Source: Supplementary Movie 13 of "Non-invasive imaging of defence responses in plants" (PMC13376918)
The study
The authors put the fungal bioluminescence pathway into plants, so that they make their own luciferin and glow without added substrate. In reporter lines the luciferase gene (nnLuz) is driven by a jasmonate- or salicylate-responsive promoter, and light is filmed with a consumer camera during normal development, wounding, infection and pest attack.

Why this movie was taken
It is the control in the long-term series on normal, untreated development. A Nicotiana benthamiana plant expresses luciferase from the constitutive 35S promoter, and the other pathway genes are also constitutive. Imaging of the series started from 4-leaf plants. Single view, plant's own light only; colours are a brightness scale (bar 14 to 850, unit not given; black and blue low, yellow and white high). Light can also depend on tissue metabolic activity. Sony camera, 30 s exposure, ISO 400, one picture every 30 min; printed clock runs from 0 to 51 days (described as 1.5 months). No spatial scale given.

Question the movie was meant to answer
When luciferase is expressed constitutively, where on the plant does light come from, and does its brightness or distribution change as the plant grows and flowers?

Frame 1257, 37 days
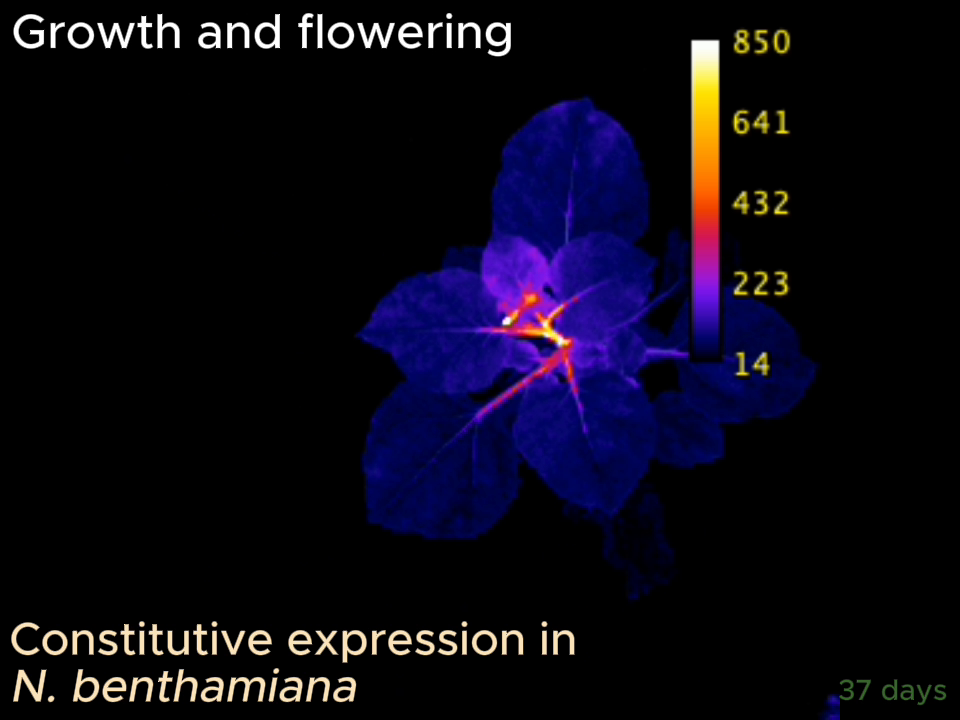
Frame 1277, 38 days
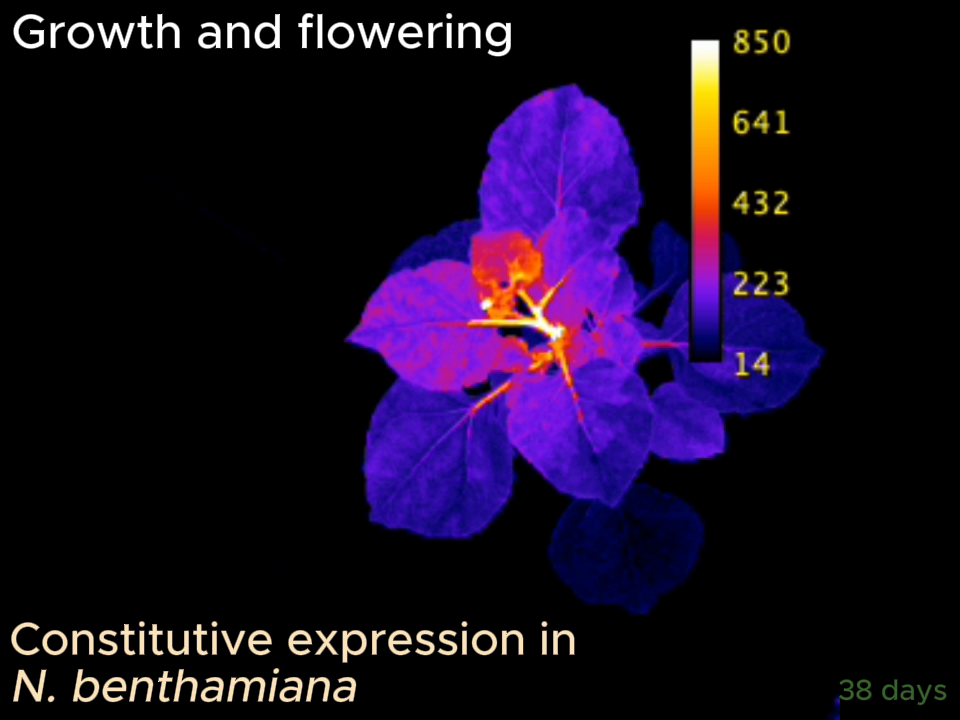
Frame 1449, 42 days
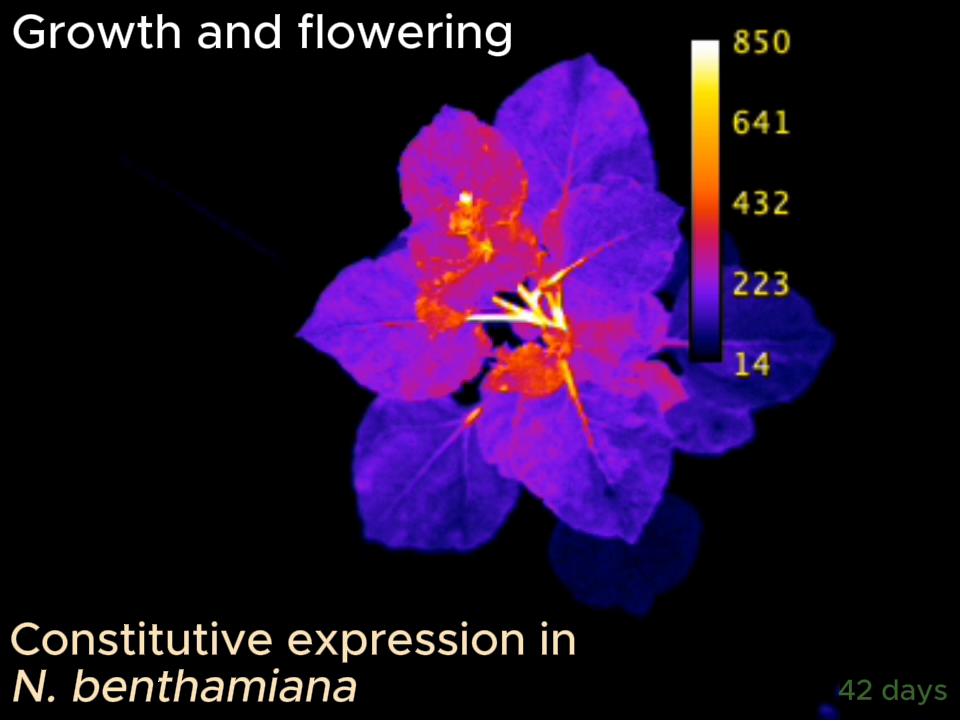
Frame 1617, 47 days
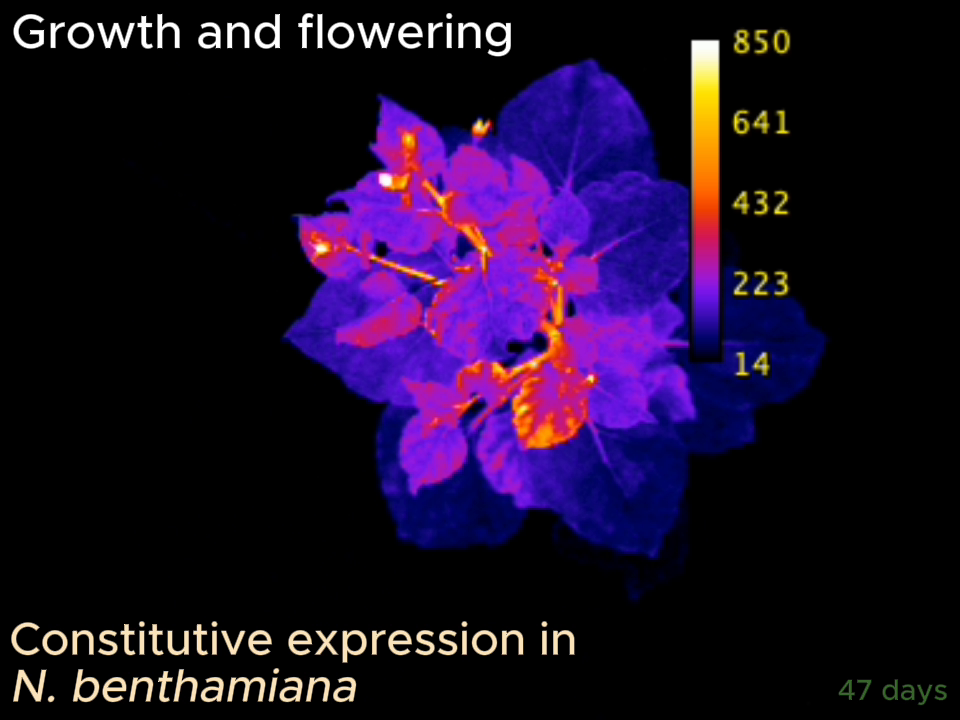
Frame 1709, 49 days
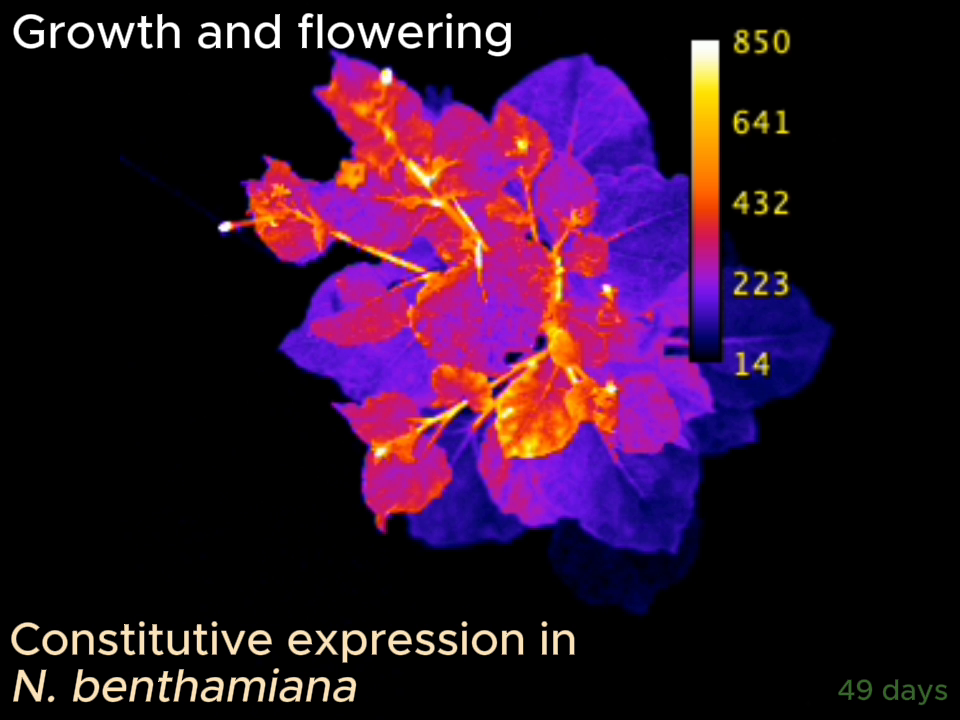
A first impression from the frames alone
Leaf glow falls over several daily cycles before leaves visibly lose shape, twice in one plant. Seen: leaf peaks weaken from about day 34 (typical leaf about 145, then 125, then below 100) while blades are still flat, and the lowest leaf crumples only on day 37. The order repeats after day 49: peaks fall over about four cycles and only then do lower blades droop and the central blade narrow. Floral tips or the crown stay saturated, so a camera-wide loss is unlikely. Inference: constitutive autoluminescence may act as an early gauge of water or carbon status through precursor, NADPH or energy supply. If so, it would also confound jasmonate and salicylate reporters during stress. The second decline overlaps flowering, so sink demand or ageing is a rival cause.

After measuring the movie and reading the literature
Glowing plant leaves dim before they wilt
In all three wiltings that could be judged, in two glowing plants, the leaves dimmed for about one to three daily cycles before they visibly lost shape, probably because the plants ran dry, although leaves also dimmed at other times without wilting.

First, the limits. Nobody recorded watering, so a water cause is untested. The order 'dim, then wilt' holds in 3 of 3 wiltings that I could judge, in two plants; the recovery order rests on one event. Leaves also dimmed at least five times without established wilting, so dimming is no specific alarm.

The control plant of this series should glow steadily, because every gene of its light pathway is always on. Measured leaf by leaf, it does not. Glow rises and falls about once a day. Up to day 34 the top blade peaks at 192 and 197; the next peaks are 148 and 108, and other mature blades follow. The first reader placed the start one cycle early. Meanwhile the bottom leaf sags in one trough (10,590 to 7,440 px), recovers, then crumples in the next (2,483 px at frame 1261). By frame 1269 it is largely re-expanded while its glow is still at its floor; the upper blade triples from 72 to 231 by frame 1281.

This reversal is the strongest evidence. Ageing, flowering or a failing camera would not undo itself in hours; being watered could. Against it, the recovery falls partly on the rising phase of the daily rhythm, and the bottom leaf never regains its old level.

The second episode is less clean. Whole-plant peaks fall from 266 to 226, 171 and 129; the lower blades first dip after about two reduced peaks and collapse after three. There is no recovery, the plant is flowering, its central blade had been fading since frame 1637, and two measured regions brightened before they fell. The jasmonate plant dims through the same cycles and crumples by eye in the same frames, though my area measure there is weak. A shared lack of water is likely; ageing or heat could contribute.

The paper does not report this. Its one figure of the experiment shows days 26, 39 and 51, and the text calls the glow evenly distributed. It warns that light depends on metabolism, and the authors rely on constitutive lines to control for it.

The biology is partly known. Constitutive tobacco dims under drought, with less caffeic acid, but sampling began when wilting appeared. Another study saw its 35S control unchanged when unwatered. What remains new is the order of events in an intact plant.

The deciding test: several 35S plants on scales, half unwatered and then rewatered, with glow, leaf area and leaf water potential logged together. If glow falls at unchanged water potential, the water reading fails.

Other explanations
1) Leaf ageing, shading or flower sink demand: about 10% as sole cause of episode 1, about 35% as main cause of episode 2. For: the JA plant's top blade falls 21.0, 13.5, 7.3, 5.5 with no wilting and no recovery; the 35S bottom leaf never regains its level; the central blade faded from frame 1637. Against: episode 1 rebounds in upper blades of different positions. 2) Chamber-wide heat or lamp fault: about 8%. For: heat cuts this glow (PMC10363767), and late dimming is shared by three plants. Against: episode 1 crumpling is not shared; a common time base is itself inferred (lag 0, r = 0.91 with the JA plant for frames 1440-1800, but the SA plant was in phase only then). 3) Camera, focus or scaling: about 2%; fixed bar and saturated flowers persist. 4) Tilted or curled blades looking dimmer: about 5%; blades dim with full silhouettes, and the re-expanded bottom leaf is still dim at 1269. 5) A dim leaf looking smaller by threshold: excluded for the episode 1 collapse, since at 1269 the leaf is large and equally dim; not excluded for the 7-day movies. 6) Root disease or pot-bound roots: about 5%; quick recovery speaks against it in episode 1.

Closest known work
PMC10363767 (opened, passages) is nearest: constitutive pathway in N. tabacum; 'mild to severe drought stresses significantly repressed the luminescence signal', with lower caffeic-acid-pathway transcripts and caffeic acid. Same: water shortage dims a constitutive glow. Left as new: dimming before visible shape loss in intact N. benthamiana, and the return order; that study's drought sampling began at first slight wilting, and the passages read describe no rewatering. PMC7164954 (opened, passages): transient 35S control stayed similar watered or unwatered; it conflicts. PMC7706306 and PMC4993721 (listings only): water stress followed by other optical means. PMC12235419 (listing only): daily rhythm from a constitutive luciferase in duckweed.

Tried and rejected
Total silhouette with an absolute threshold, because dimming alone shrinks it; replaced by a local relative threshold on single leaves. Whole-plant median alone, because bright new shoots enter; supplemented by fixed blade regions, which moving shoots can also enter. A start at the day-34 peak: rejected. Dimming as a specific predictor of wilting: rejected. Cases without established wilting: 35S top blade peaks 258 to 216 and 247 to 216; JA top blade 21.0 to 5.5; SA plant at the end; Movies 4 and 6. The day-42 vein flash in the SA plant was noted, not pursued.

